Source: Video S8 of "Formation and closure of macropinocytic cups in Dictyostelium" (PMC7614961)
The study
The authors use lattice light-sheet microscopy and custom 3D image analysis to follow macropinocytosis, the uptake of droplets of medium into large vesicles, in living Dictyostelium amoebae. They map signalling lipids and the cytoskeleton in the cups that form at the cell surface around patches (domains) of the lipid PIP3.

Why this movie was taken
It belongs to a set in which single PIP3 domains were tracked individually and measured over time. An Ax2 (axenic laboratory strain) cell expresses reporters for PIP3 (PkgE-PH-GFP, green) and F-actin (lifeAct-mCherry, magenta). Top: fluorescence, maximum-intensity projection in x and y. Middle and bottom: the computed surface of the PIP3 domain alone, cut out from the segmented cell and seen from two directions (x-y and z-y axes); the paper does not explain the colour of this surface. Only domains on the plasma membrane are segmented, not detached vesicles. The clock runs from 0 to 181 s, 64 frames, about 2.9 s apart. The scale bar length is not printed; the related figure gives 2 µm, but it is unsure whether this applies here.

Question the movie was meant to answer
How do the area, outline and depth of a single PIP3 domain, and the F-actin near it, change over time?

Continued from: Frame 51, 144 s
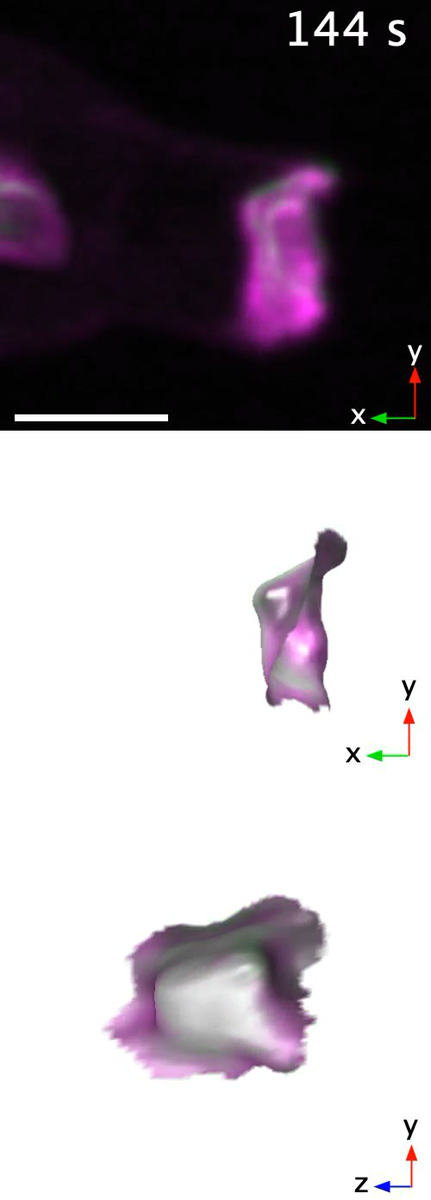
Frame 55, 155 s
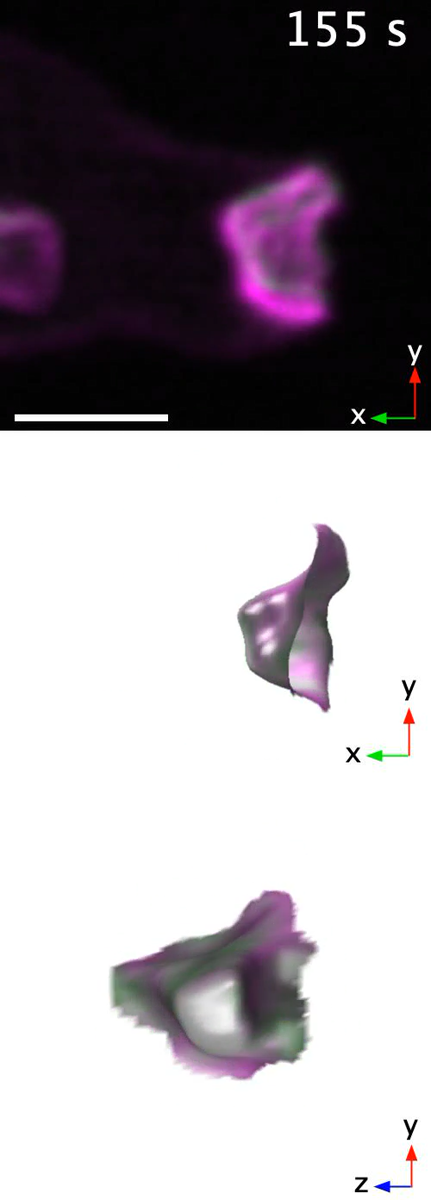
The cup deepens into a narrower, rounder pocket, mostly because its floor sinks toward the cell body while the lips barely advance. The domain gains roughly a fifth in depth by 155 s. Face-on, the smooth floor shrinks steadily as steep walls take over its margins, so membrane that was floor probably becomes wall. The gap in one side wall at 146 s fills by 149 s, so it was transient or a threshold effect.

F-actin, earlier a broad mass, resolves into a U around the base and sides, with a PIP3 line just inside it. This supports a PIP3-rich lining backed by an actin scaffold. PIP3-dominant patches appear on the walls and at the edge, so actin enrichment still varies around the rim. Both lips continue to point outward, and the mouth remains open.

The second F-actin-rich site shrinks into a rounder, ring-like profile as PIP3 fades. That makes closure more plausible than at 129 s, but the projection cannot show sealing.

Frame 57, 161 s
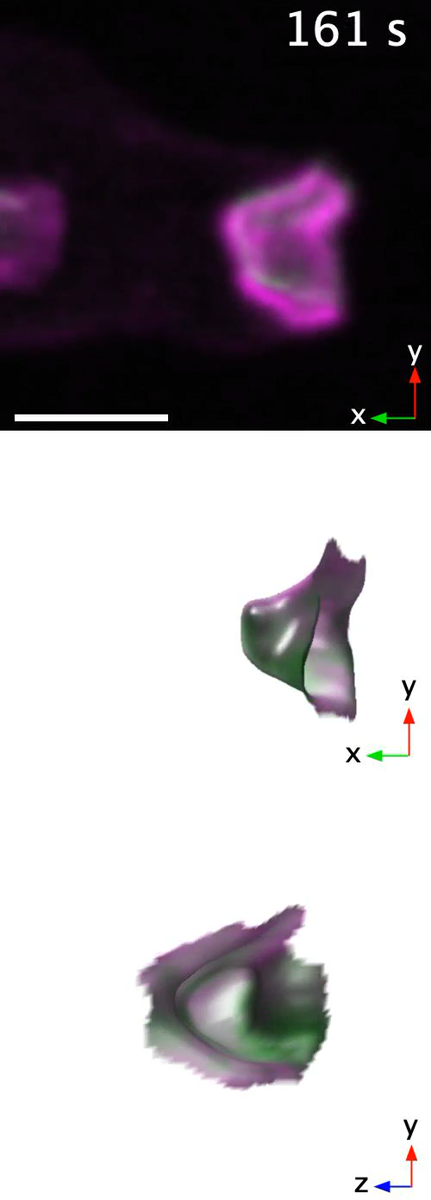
The cup now grows outward: its lips advance while its base holds still, the reverse of the previous interval, when the floor sank. The lip at one end moves out steadily and the longer, bent one mostly by 158 s, deepening the domain by about a tenth. In projection, F-actin also strengthens across the formerly dim mouth side, linking the lips and leaving a darker interior. Actin polymerisation is therefore probably raising the lower side walls between the lips; the line is not evidence of closure, because a near or far wall could project across an open mouth.

Face-on, the floor narrows toward a wedge as a sharp, curved crease marks steep walls around it, perhaps slightly overhanging. One side wall becomes strongly PIP3-dominant from 158 s, so actin and PIP3 remain unevenly matched. The mouth stays open. The bent lip's notched tip has no matching fluorescence loss, probably a threshold effect.

The second F-actin-rich site loses its clear ring-like profile, weakening the case for closure there.

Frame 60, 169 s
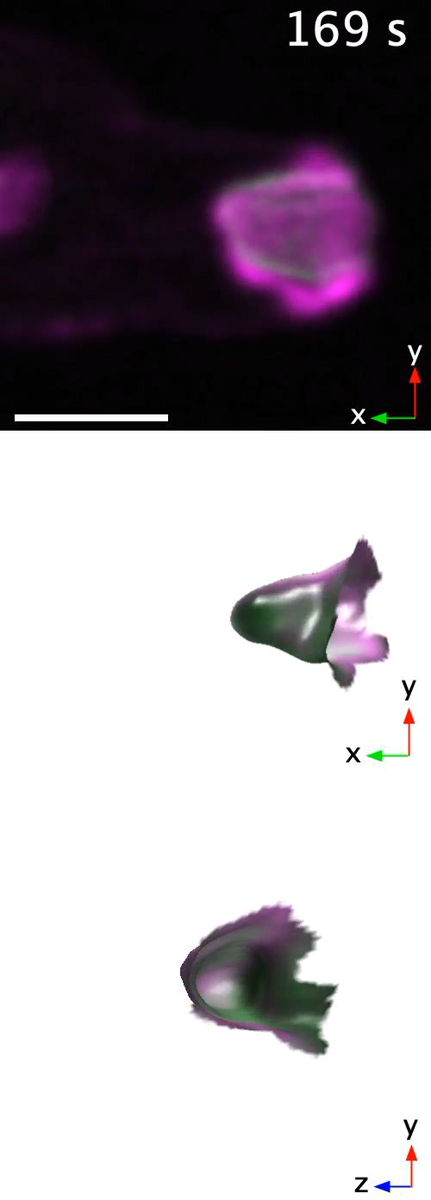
The cup becomes deeper and narrower while its mouth side fills with F-actin, the strongest sign so far that it may be starting to close. The domain deepens by roughly a quarter, mostly by 167 s as the side wall between the lips advances; its base then tapers slightly toward the cell body. The concave front between the lips fills by 167 s and bulges outward by 169 s. Actin polymerisation is probably extending the walls, perhaps inward over the mouth, though a single tall wall projected across it would look similar.

PIP3 lines both flanks inside brighter F-actin, consistent with a membrane pocket in an actin scaffold. Face-on, the pocket rounds and narrows, but one side still opens through a ragged, PIP3-dominant wall, so sealing is not shown.

At 169 s the segmented domain loses much of its outer skirt while F-actin remains at the lips. This probably reflects falling PIP3 there or a threshold effect, rather than wall collapse.

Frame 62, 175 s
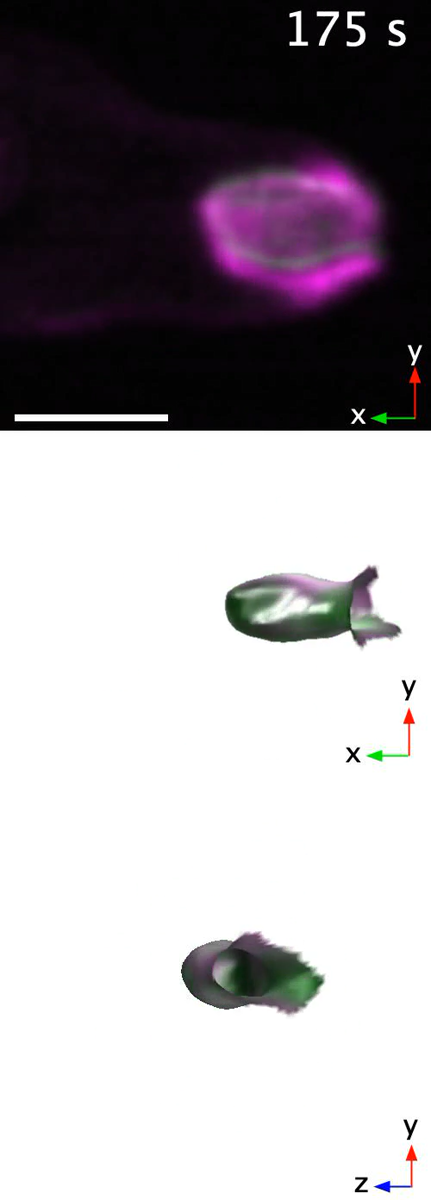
The cup is now closing: its mouth constricts just behind the lip tips, turning the flared cone into a flask. On the segmented surface the narrowing is abrupt. At 172 s the walls still splay widely, but by 175 s the domain is a nearly even tube with a small, round opening. Seen face-on, the body now bulges beyond that opening on one side, so the walls overhang it. In projection the PIP3-lined flanks converge only moderately toward the mouth, so much of this narrowing lies along the viewing depth or is loss of the outer skirt. F-actin stays dense at both lips.

The domain deepens by about a tenth by 172 s and then holds, so narrowing dominates at the end. Deepening and narrowing before constriction below the lip resembles the base closure described in these cells. There SCAR/WAVE stays at the lip and is absent from the constriction, so closure is thought to be driven remotely: lip polymerisation stretches the cup and membrane tension draws it in (PMC7616836). Neither SCAR nor tension is reported here, so this is an inference.

The opening is still visible, so sealing is not shown. A PIP3-rich flap persists on one side. Some skirt regrows at 172 s and is lost again, so the loss at 169 s was at least partly a threshold effect or changing PIP3.

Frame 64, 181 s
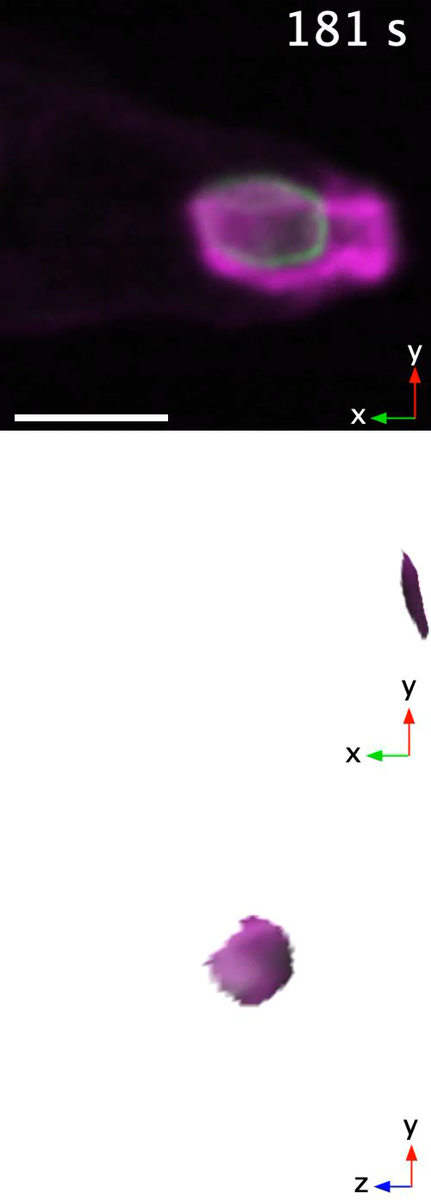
The cup seals within about six seconds and probably releases its pocket as a macropinosome. By 178 s the neck behind the lips has pinched to a thin stalk between a rounded body and a flared skirt. By 181 s PIP3 forms a complete ring whose tapered mouth end has become blunt, and the tracked domain, limited to plasma membrane, is only a small, nearly flat disc at the cell surface. A fine remaining connection could escape detection.

Constriction below the lip leaves the lip membrane outside. There F-actin forms a blunt cap with little PIP3, matching the actin-like disc. Two F-actin prongs persist where the neck walls had been, while the PIP3 membrane has pulled back from them and F-actin along the vesicle's mouth end has thinned relative to PIP3. F-actin still backs the vesicle's base. This fits the membrane detaching from its actin scaffold and springing back, as described when cups in this species close; that detachment is taken as a sign of membrane tension (PMC7616836). It makes stretching of the neck, rather than actin squeezing it, the likelier cause, but the frames do not report tension or show what severed the membrane.

Minutes of uneven shaping thus end in rapid closure. This also supports reading the rings at 0 s as internalised macropinosomes.

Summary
In macropinocytosis, a PIP3 patch marks the membrane that will line a cup, while F-actin raises and supports its walls; this organisation is known from earlier work. Here a tiny domain on an F-actin patch at 0 s spread by 8 s, shrank by 28 s, then regrew. By 74 s an actin-backed protrusion had carried it away from the cell body, still as a nearly flat sheet. F-actin accumulated unevenly, first at the ends and along one side, and only by 112 s lay around most of the edge. The ends then pushed ahead of the middle (120 s), forming two cleft lips whose gap filled by 144 s to give an open cup. The floor sank by 155 s and the walls advanced by 169 s. The mouth narrowed at 175 s, and by 181 s a PIP3-lined vesicle had apparently separated, its mouth end pulled back from the F-actin of the neck, leaving a small actin-rich disc at the surface. Elsewhere on the cell, a PIP3 ring lost its F-actin coat by 97 s, probably another macropinosome just taken in. Actin polymerisation probably drove the shaping; the final constriction resembles the tension-driven base closure described in these cells (PMC7616836), but this movie does not report tension.

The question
Partly answered, for one domain. Face-on spread rose early, dipped and recovered (8-40 s), then grew to about four times its 40 s extent by 109 s. It stayed near that until 118 s, partly returned to it at 138 s, and fell by more than three quarters by 175 s as membrane folded into depth, before only a disc was left. So outward spreading stopped about a minute before closure while F-actin and depth kept increasing, in line with the stalled-wave idea that cups close after their domains stop expanding (PMC7616836). The true folded area cannot be read from these views, however. The outline changed from patch to elongated sheet (89 s), then to a broader sheet, a cleft cup and a narrow-mouthed flask (175 s). Depth came late: ambiguous at 74 s, better at 120 s, clear by 144 s, nearly doubled by 172 s, then level. F-actin moved from an uneven band to a patchy rim (112 s), then to a scaffold around the cup (155 s). Sizes are only relative because the scale is uncertain, segmentation thresholds affect area, and the surface shading is only inferred to show the reporters.

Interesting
1. The cup constricts behind its lip (175-181 s), leaving F-actin-rich, PIP3-poor membrane outside, and the vesicle's mouth end then recoils from its F-actin. The position is fairly certain. Base closure of this kind is thought to come from lip polymerisation stretching the cup until tension pinches it and the membrane leaves its scaffold (PMC7616836); that mechanism is not tested here. Imaging membrane and SCAR with a tension sensor, and inhibiting Arp2/3 acutely just before closure, would test it.

2. A small surface domain remains after closure, and the tracked domain began small near apparent fresh macropinosomes. In other cups of this species, PIP3 left at the membrane after base closure can form further macropinosomes (PMC7616836). Whether that applies to either domain here is a guess, because the movie ends there and the first domain's origin is unseen. Longer tracking with an active Ras reporter would show whether this disc regrows.

3. Between 144 and 155 s the floor sinks while the lips barely advance, so deepening may not depend only on lip growth. The movement is moderately certain. Retrograde actin flow pulling the membrane inward has been proposed (PMC7616836), and membrane flow or actin at the base could also explain it. Photobleached marks on actin and membrane, measured against the cell body, could separate these.

